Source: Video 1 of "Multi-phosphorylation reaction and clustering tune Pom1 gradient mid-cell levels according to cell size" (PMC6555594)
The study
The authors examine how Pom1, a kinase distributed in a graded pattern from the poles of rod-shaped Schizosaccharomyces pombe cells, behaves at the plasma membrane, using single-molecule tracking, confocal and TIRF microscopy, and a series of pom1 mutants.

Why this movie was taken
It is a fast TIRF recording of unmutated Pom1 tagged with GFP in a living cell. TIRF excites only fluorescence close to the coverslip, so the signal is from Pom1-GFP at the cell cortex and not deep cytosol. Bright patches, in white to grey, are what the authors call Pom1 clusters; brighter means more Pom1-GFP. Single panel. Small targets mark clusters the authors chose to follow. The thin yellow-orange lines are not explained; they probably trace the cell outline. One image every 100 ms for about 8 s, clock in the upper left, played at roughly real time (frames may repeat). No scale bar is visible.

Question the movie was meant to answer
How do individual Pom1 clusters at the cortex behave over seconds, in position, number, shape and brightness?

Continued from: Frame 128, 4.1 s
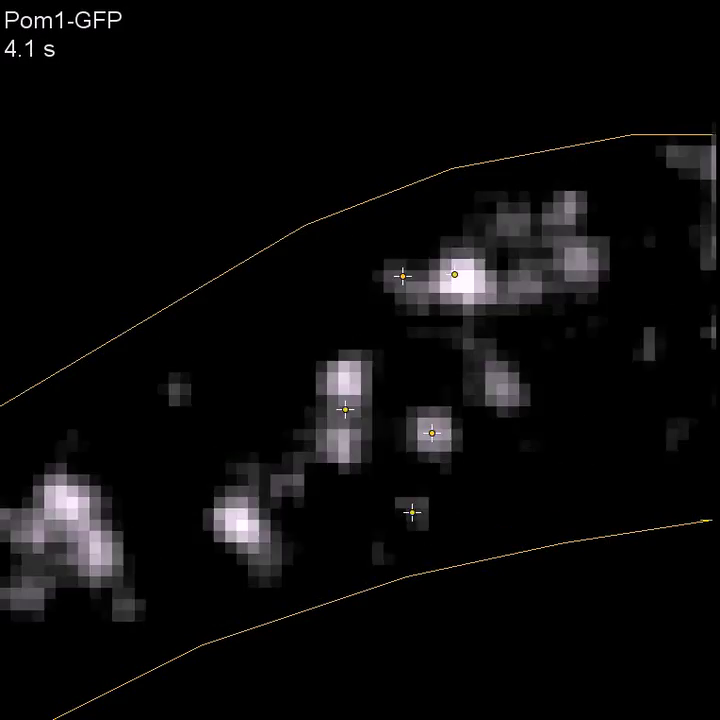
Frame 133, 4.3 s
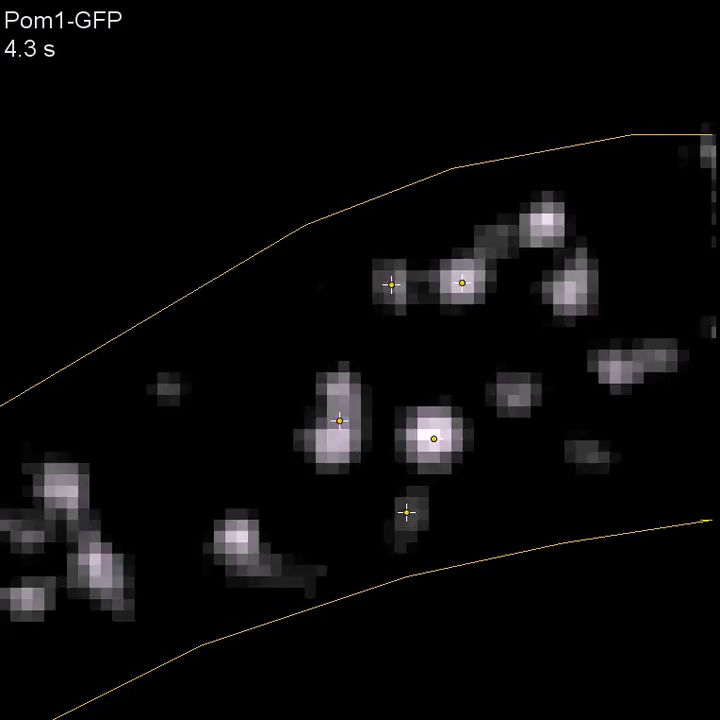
The upper Pom1 body continues its uneven split, now mainly by the rich end losing Pom1. That end falls from very bright to moderate by 4.2 s while the weak remnant lies farther away, and at 4.3 s the remnant has gained some Pom1 and is a compact patch joined by only a faint bridge. Some Pom1 may have passed along the bridge, but the remnant's small gain cannot account for the loss, so release or spreading probably took most of it. Deeper in the field, Pom1 forms a ring-like chain at 4.2 s that breaks into separate patches, again suggesting neighbours blurred together.

The central cluster stays modest at 4.2 s, then refills sharply almost in place, so the net detachment I described was temporary. A deeper neighbour dims meanwhile, but the side pair also refills after its own dip, which favours recruitment over transfer alone. An unmarked cluster saturates at 4.2 s and falls back with a trailing arm; axial movement remains possible. The faint cluster lengthens slightly without clear growth.

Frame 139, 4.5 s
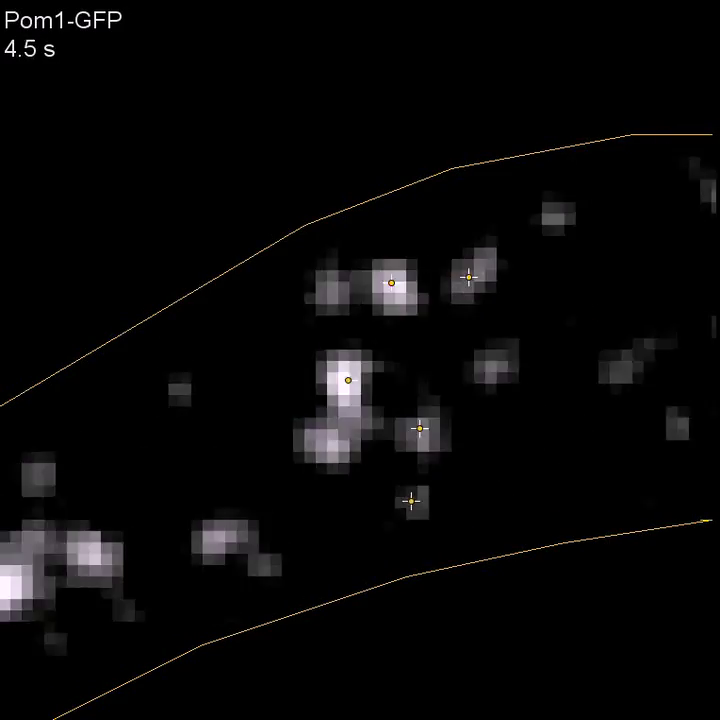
The upper Pom1 body completes its split as its two ends trade places in richness. The bridge is gone at 4.4 s and stays absent at 4.5 s. The once-rich end fades to a dim, drawn-out patch, while the remnant first loosens into a weak, irregular patch and then refills almost in place, with a side patch attached. Because this gain comes after the bridge has gone, recruitment from the cytosol or dilute membrane pool is likelier than direct transfer, though undetected sparse Pom1 could still cross the gap.

The central cluster keeps most of its Pom1 at 4.4 s, briefly touching the faint marked cluster, then loses more than half of it within 100 ms and is left weak but present. The side pair's upper lobe begins gaining before that loss and becomes very rich, so the central cluster is unlikely to be its first source. Its lobes remain joined.

Deeper clusters fade while one at the opposite end of the field saturates, so a slight tilt in the TIRF layer could contribute, but Pom1 redistribution fits too.

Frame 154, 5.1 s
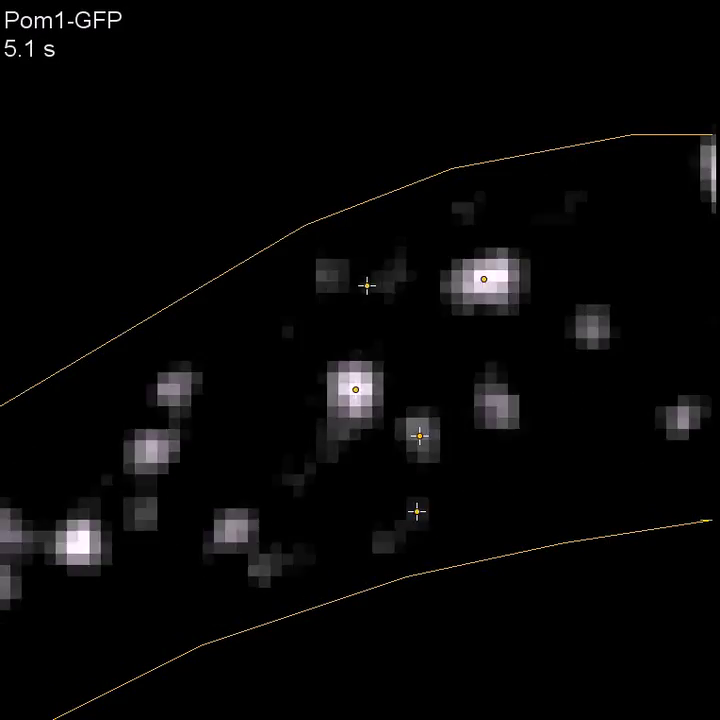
The two halves of the former upper body now behave as separate clusters, which supports the split: the gap between them stays essentially open to 5.1 s. Their richness reverses again by 4.6 s, the deeper half refilling as the remnant fades. By 4.7 s the deeper half is very rich and elongated, gaining more Pom1 than the remnant appears to lose, so recruitment probably contributes. It dims and compacts, then refills near the same place, while the remnant breaks into weak patches.

In the side pair, Pom1 concentrates in the upper lobe as the lower nearly vanishes at 4.8 s. The lower lobe returns by 4.9 s, then fades to a tail. These opposing changes fit passage between the lobes, although both had dimmed at 4.7 s, so exchange with the cytosol or dilute membrane pool remains likely.

The central cluster stays poor in Pom1 but does not disappear, unlike its earlier quick refills. A deeper unmarked cluster becomes rich at 4.8 s, vanishes, then reappears. The faint cluster flickers without growing.

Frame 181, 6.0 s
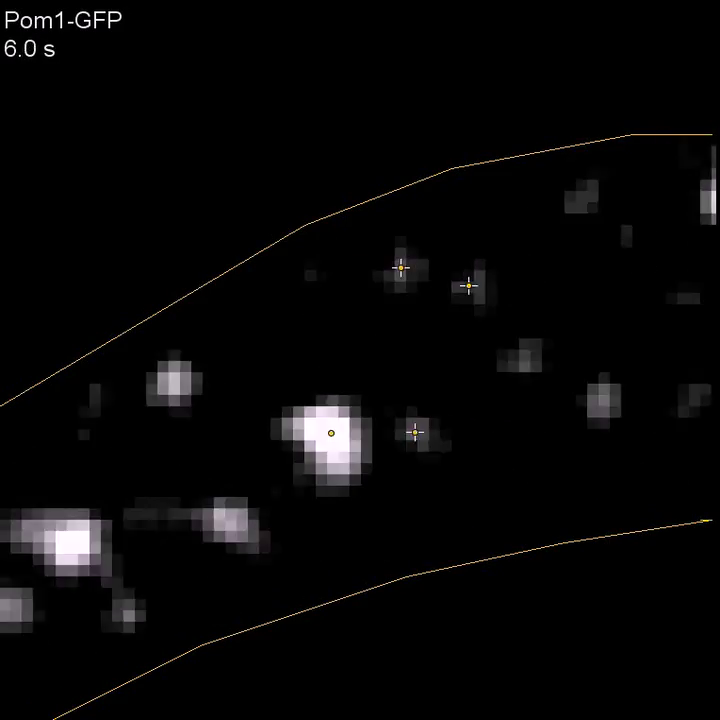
Pom1 builds up strongly, but with a sharp interruption, in the cluster that had been the side pair, while the deeper half of the former upper body empties. Within the pair, the lower lobe is richer at 5.2 s, but one compact peak is back near the upper position by 5.4 s. That peak broadens and shifts to about the former lower-lobe site by 5.7 s, through lateral movement or exchange between sites. It saturates at 5.8 s, collapses at 5.9 s to a dim, drawn-out patch with a separate fragment, and at 6.0 s is back nearly in place, larger than before. The growth is therefore not steady accumulation. Patches at the opposite end of the field stay rich at 5.9 s, so uniform defocus does not explain the dip; Pom1 leaving and returning fits, and local axial movement is a strong alternative for so fast a swing.

The deeper half links to a neighbour, compacts, then fades to a trace without fusing with the remnant, which fits release or spreading. The central cluster nearly empties at 5.2 s, recovers at 5.3 s, fluctuates and is weak again by 6.0 s. The faint cluster disappears after 5.4 s; a broad Pom1 patch appears near its site at 5.8 s and is gone at 5.9 s, so this was not lasting assembly.

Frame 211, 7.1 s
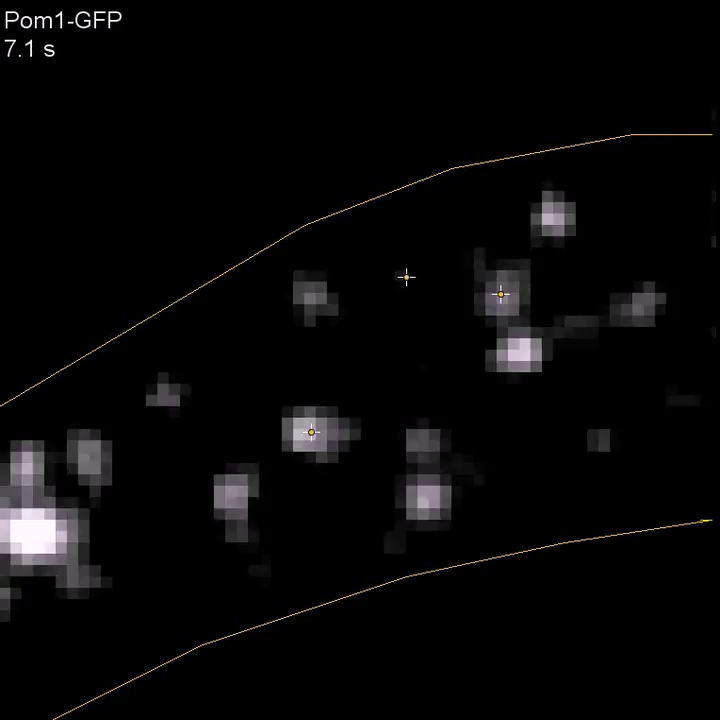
The saturated cluster that had been the side pair loses most of its Pom1 abruptly, leaving a modest cluster that persists. At 6.2 s it is still very rich and joined by a faint bridge to the central cluster, which has gained Pom1, so some may have passed between them. By 6.3 s the bridge is gone and both are much poorer, which favours detachment or spreading over transfer alone; axial movement could contribute. The cluster then holds modest, fluctuating Pom1 nearly in place, while the central one fades out by 6.9 s. A patch near its former site at 7.1 s could be refilling or a new neighbour.

The deeper half, reduced to a trace, refills strongly by 6.4 s and touches a neighbour. The two stretch into a dim chain at 6.9 s, then resolve as a weak patch beside a rich one, arguing against lasting fusion. The remnant briefly refills, then empties.

A patch toward the lower edge comes and goes: it is present at 6.7, 6.9 and 7.1 s, richer each time, but almost absent at 6.8 s and missing at 7.0 s. Repeated brief binding near one site, or movement in and out of the TIRF layer, fits this better than gradual assembly.

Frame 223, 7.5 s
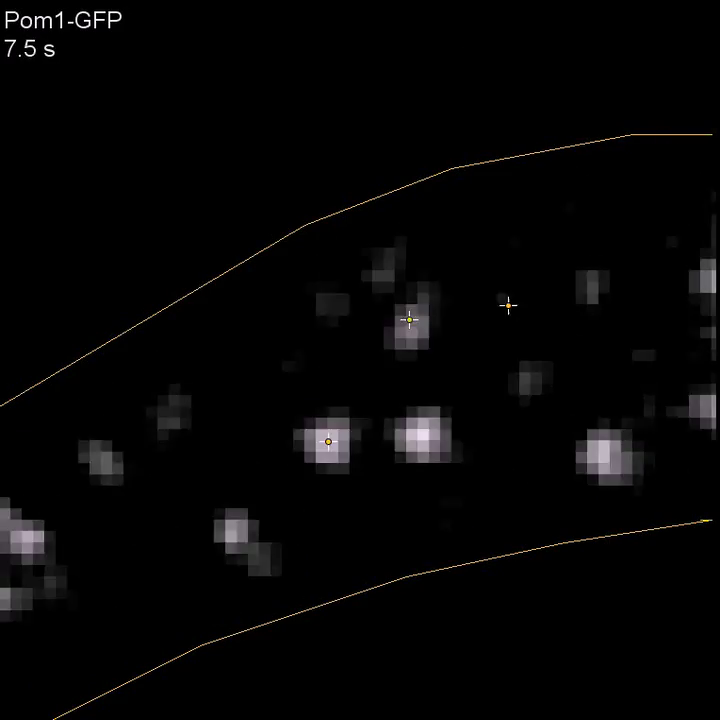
Pom1 continues to empty and refill persistent cortical sites. The cluster that had been the side pair almost disappears at 7.3 s, returns very rich at 7.4 s only slightly displaced, then falls to moderate. Other clusters gain Pom1 during that loss, so uniform defocus is unlikely. Rapid exchange with the cytosol or dilute membrane pool fits, but so steep a drop and return could include local axial movement. The patch near the central site survives several dips and is rich at 7.5 s.

The remnant refills in place by 7.3 s, so it had not been lost. At 7.5 s its old site holds only a weak patch, with a richer one a short distance away; lateral movement, an uneven split or fresh recruitment could explain this. The deeper half links to its refilled neighbour at 7.3 s, then empties, again without lasting fusion.

The intermittent patch toward the lower edge is gone at 7.2 s, only weakly present at 7.3 s and gone again at 7.4 s, so it still shows no sustained growth.

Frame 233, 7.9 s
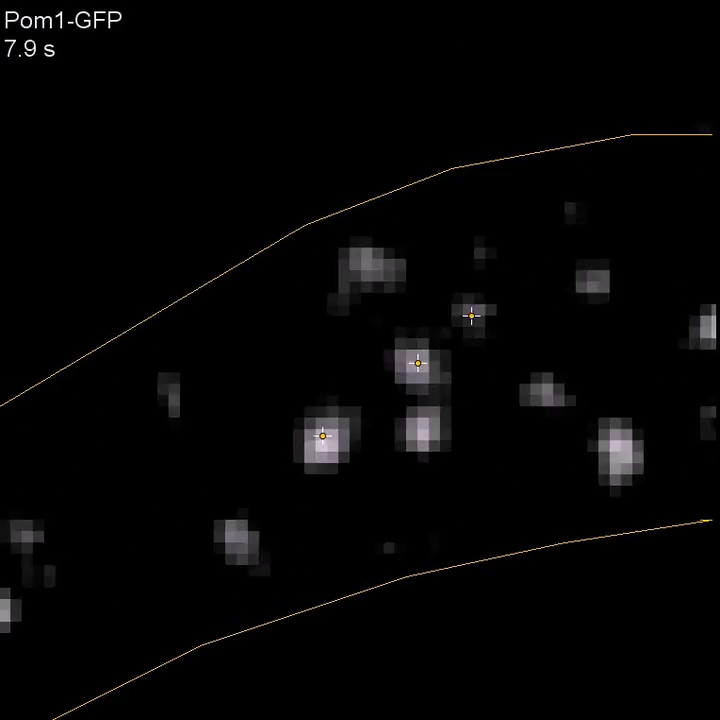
Pom1 again empties and refills at persistent sites, but one marked cluster now also shows fairly clear lateral movement. The remnant-derived patch stays near one place through 7.7 s, then steps toward the lower edge at 7.8 and again at 7.9 s, visible in every image and becoming richer; drift in the membrane is the simplest reading, though replacement by a newly recruited patch remains possible. The deeper half, which I had described as emptied, regains Pom1 by 7.6 s, so that loss was temporary. It fades at 7.7 s and is essentially undetectable at 7.8 s, and a weak patch lies nearer the remnant-derived one at 7.9 s. Drift with detachment could explain this, but the gap breaks continuity, so a new weak cluster is as likely.

The marked cluster below them saturates at 7.6 s, falls to moderate, then refills. Its unmarked neighbour vanishes at 7.6 s and is back near its old site by 7.9 s, after a brief patch nearer the lower edge. Transfer could explain the first exchange, but both are rich again by 7.9 s, so recruitment from the cytosol or dilute membrane pool probably contributes, though axial movement could too.

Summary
Pom1 binds the membrane near cell poles after Tea4–PP1 dephosphorylates it, spreads, and autophosphorylates to detach, by earlier work [PMC4547846]; another study proposes stable clusters that land and leave as units [PMC6524964]. None of those steps is visible here. On this cortex, Pom1 sits in discrete patches whose content swings within 100 ms while many positions persist. Three rich clusters touch by 0.7 s, but part by 1.1 s. The central cluster empties and refills repeatedly: low at 2.4 s, full at 3.0 s, weak at 3.6 s, rich at 3.8–4.0 s, then mostly poor from 4.5 s, almost gone at 5.2 and 6.9 s, with later pulses near its site. An upper body forms at 3.5 s, disperses, refills by 4.0 s, then divides, with its halves separate from 4.4 s. A side cluster splits at 2.2–2.6 s; a later side pair, partly new, forms at 3.5 s and becomes one cluster that saturates at 5.8 s, collapses at 5.9 s, is richest at 6.0 s and loses most Pom1 by 6.3 s. One marked cluster drifts laterally at 7.7–7.9 s. Signal over the field falls by about half from the first to the last quarter; bleaching probably contributes, but refilling shows that new or unbleached Pom1 reaches these sites.

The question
The movie answers partly. Position: many clusters stay nearly fixed for seconds, others shift in small steps (7.7–7.9 s). Number and shape: clusters elongate, touch and part. The upper body's division is the best split (4.1–5.1 s); apparent fusions (0.7, 3.5–3.7 s) did not last, and neighbours blurred by limited resolution could mimic both. Growth was pulsed, not gradual (5.8–6.0, 6.7–7.1 s). Brightness: neighbours gain and lose Pom1 independently, as at 0.4–0.5 and 7.3–7.4 s, and regions across the field hardly vary together, so bleaching or uniform defocus cannot explain most swings. The movie does not separate cytosolic exchange, lateral flow and local axial movement, or give cluster lifetimes, because identity is uncertain after gaps. One cell without independent measurements cannot give rates.

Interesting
1. Pom1 returns to nearly the same sites: average maps of the first and second halves of the movie match (correlation about 0.6, against 0.3 or less when one map is shifted by three or more resolved image elements). A scaffold or lipid domain might retain it, or residual Pom1 might seed refilling. Fairly sure of recurrence, unsure of cause. Test: map recurrence in many cells, with Tea4 or lipid markers.

2. Connected lobes change oppositely, as in the side pair (4.8–4.9 s) and upper body (4.1 s), suggesting lateral passage; yet the upper halves also trade richness after the gap opens, so independent exchange could suffice. Low confidence. Test: photoconvert one lobe and follow its molecules; correlate many pairs.

3. A saturating cluster appears at 3.3 s and collapses by 3.4 s, and another collapses and returns at 5.8–6.0 s. A preformed Pom1 cluster or vesicle-associated structure may have briefly approached the membrane, or Pom1 loaded and left abruptly. Confident of the events, unsure of their nature. Test: simultaneous TIRF and widefield imaging with a membrane reference, alongside microtubule and vesicle markers.

